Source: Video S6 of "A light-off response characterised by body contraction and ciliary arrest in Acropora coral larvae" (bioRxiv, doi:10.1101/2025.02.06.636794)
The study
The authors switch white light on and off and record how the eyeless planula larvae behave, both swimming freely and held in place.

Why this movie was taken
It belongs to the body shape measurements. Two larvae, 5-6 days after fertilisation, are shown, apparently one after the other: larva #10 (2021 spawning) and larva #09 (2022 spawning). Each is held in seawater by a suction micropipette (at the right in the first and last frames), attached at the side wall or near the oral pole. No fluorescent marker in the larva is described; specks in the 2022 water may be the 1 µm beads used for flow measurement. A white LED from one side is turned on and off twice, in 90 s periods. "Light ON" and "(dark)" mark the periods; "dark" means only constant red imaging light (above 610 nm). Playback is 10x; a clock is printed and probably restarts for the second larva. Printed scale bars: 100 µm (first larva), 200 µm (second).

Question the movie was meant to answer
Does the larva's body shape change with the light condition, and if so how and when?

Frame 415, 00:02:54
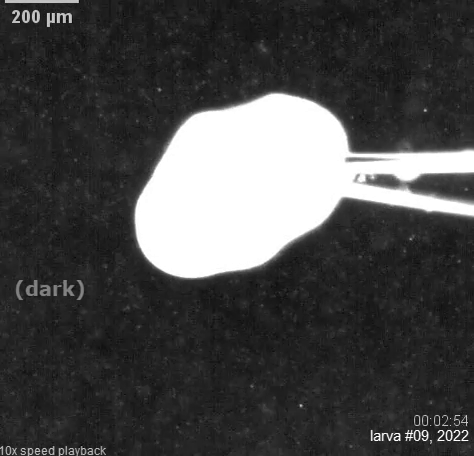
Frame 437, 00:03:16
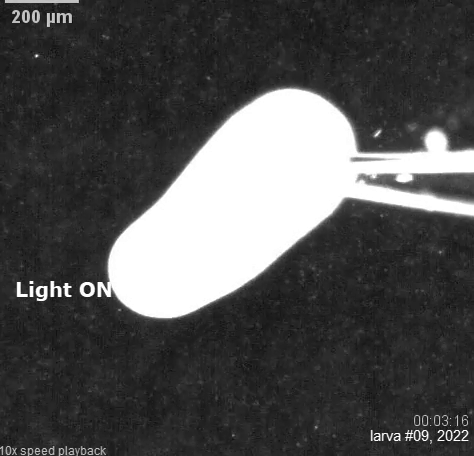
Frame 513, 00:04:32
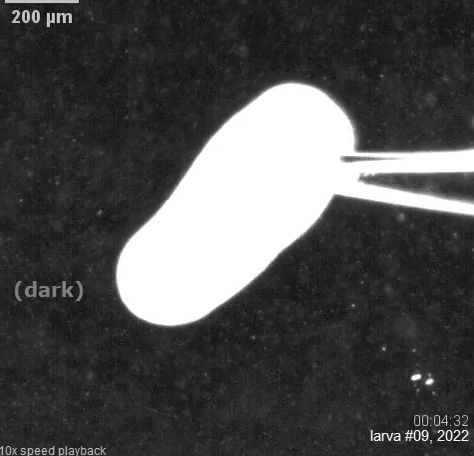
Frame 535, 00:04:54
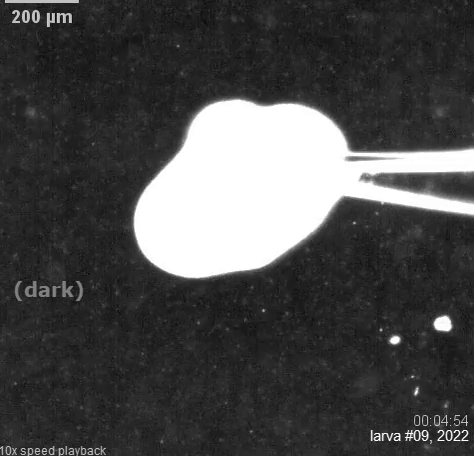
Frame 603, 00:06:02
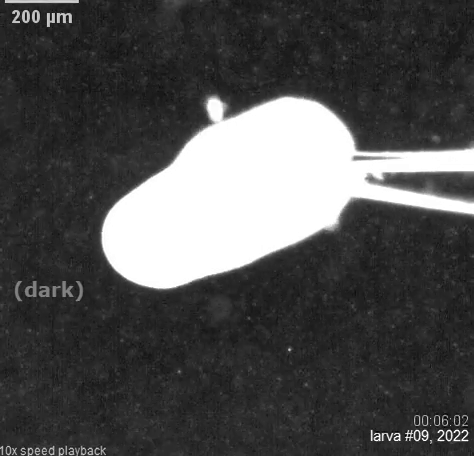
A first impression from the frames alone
The larva re-extends in the dark about a minute after each light-off. Seen: both sustained relengthenings begin before the light returns. The first reaches about 690 µm by 03:00, and the second about 750 µm by 06:02 with the dark label still on. The first one precedes any possible learning of the 90 s schedule. Larva #10 largely holds its contraction in the dark. Inference: the contraction may be a transient response to the light decrement that adapts, rather than a posture held by darkness. Individuals may adapt at different rates.

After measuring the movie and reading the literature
Coral larva lengthens again while still dark
One tethered coral larva that balls up when the light goes off began to lengthen again about a minute later in both of its dark periods, but two other larvae did not clearly do so, and the authors already say that larvae eventually elongate in long darkness.

The deciding tests, longer or varied dark periods and slow ramps against steps, cannot be run on these movies, and most larvae I measured did not behave this way. Sustained lengthening in the dark occurred in 1 of 3 larvae and in 2 of 6 dark periods, both from larva #09.

What is seen is clear. Larva #09 shortened from about 1060 to 530 µm after light-off. About 65 s into the first dark period it began to extend, recontracted at 164 s, and reached 703 µm before the light returned. In the second it began at about 60 s and reached 771 µm while still dark. Three thresholds agree. These climbs, 175 and 243 µm, exceed those seen while the larva was compact, 28 and 70 µm. A random walk built from the compact-phase steps rarely or never climbs as far, although I chose the windows after seeing the data. Apparent volume was flat in the first rise and grew 5% in the second, so tilt is at most a small part.

Several measurements go against a general rule. Larva #10 held its contraction in the first and third dark periods and rebounded only slightly in the second. The larva in Video S2 was still round 73 s after light-off. Larva #09 made short lengthenings that it reversed, peaking at 308 and 320 s, and was shortening slightly before the second light-off. Mean swimming speed stays low through 90 s of darkness in Fig. 2A. I can say that this larva's contraction probably decays (0.65); spontaneous movement is the main rival (0.28).

The cause is untested. Sensory adaptation, muscle fatigue or a fading slow signal would look alike, and so would sensitivity to the level of light rather than to its change. The first reader's inference is therefore only partly supported.

The result is not new. The Discussion says that in prolonged darkness the larvae eventually elongate and resume swimming, "data not shown" in the journal version. Fig. 5A already plots a 2022 larva climbing to about 1.85 by 360 s, which matches larva #09, and the 2022 mean turns up late in the second dark period while the 2021 mean stays flat. Table S3 pools the second half of each period, so it does not separate the late rise. In A. tenuis, Sakai and colleagues reported swimming that reaches its minimum 30-40 s after dimming and then recovers. What remains is the onset time in one larva. The authors list gradual dimming as future work; many larvae held in longer darkness would settle the timing.

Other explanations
Probabilities are for the main cause and sum with the 0.65 above to 1.
(1) Spontaneous squirming from a contracted posture, falling late in the dark by chance: 0.28. For: reversed lengthenings peaking at 308 and 320 s, recontraction at 164 s, one larva with two bouts. Against: late rises exceed compact-phase fluctuation and come at similar delays.
(2) Tilt toward or away from the viewer: 0.04. Against: apparent volume almost flat in dark 1. For a minor share: it rises 5% in dark 2, falls to 2.7 at the shortest point of dark 1, and is 3.5 in the first light period against 3.2 in the second, so the silhouette is not an exact volume; glare may add to this.
(3) Wrong labels or clock: 0.01. Brightness steps match the labels in larva #10; larva #09 is saturated and cannot be checked independently, but onset is nearly 30 s before light-on.
(4) Micropipette slip: 0.01; attachment looks stable.
(5) Learning of the 90 s schedule: 0.01; the first episode precedes a full recorded cycle.

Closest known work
PMC7572417 (Sakai 2020, A. tenuis; passages opened): swimming falls from 10 s, reaches its minimum 30-40 s after the dimming step, then larvae resume the initial speed. Same: transient response to dimming. Differs: speed, not body length; another species.
PMC13245902 (journal version of the source; passages opened): states eventual elongation in prolonged darkness, data not shown. Left as new: only the onset at about 60-65 s in one larva, 2 dark periods.
PMC13499137 and PMC11412693: abstract openings only, loosely related, not opened.

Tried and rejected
A flow proxy beside larva #09 (frame-to-frame correlation of the bead background) gave 0.09-0.25 with no interpretable light effect and did not detect the known arrest, so it counts for nothing. Two fixed-threshold segmentations of S2 failed on the dark body; replaced by a convex hull, checked by overlay from light to the last frame. Corrected: the S2 clock counts from light-off, so its last frame is about 73 s, not 68 s, after light-off. Side note: the printed 100 µm bar for larva #10 is 116 px, giving an area near 0.04 mm2, below every trace in Fig. 5B, so it is probably mislabelled; pixels and ratios were used there.

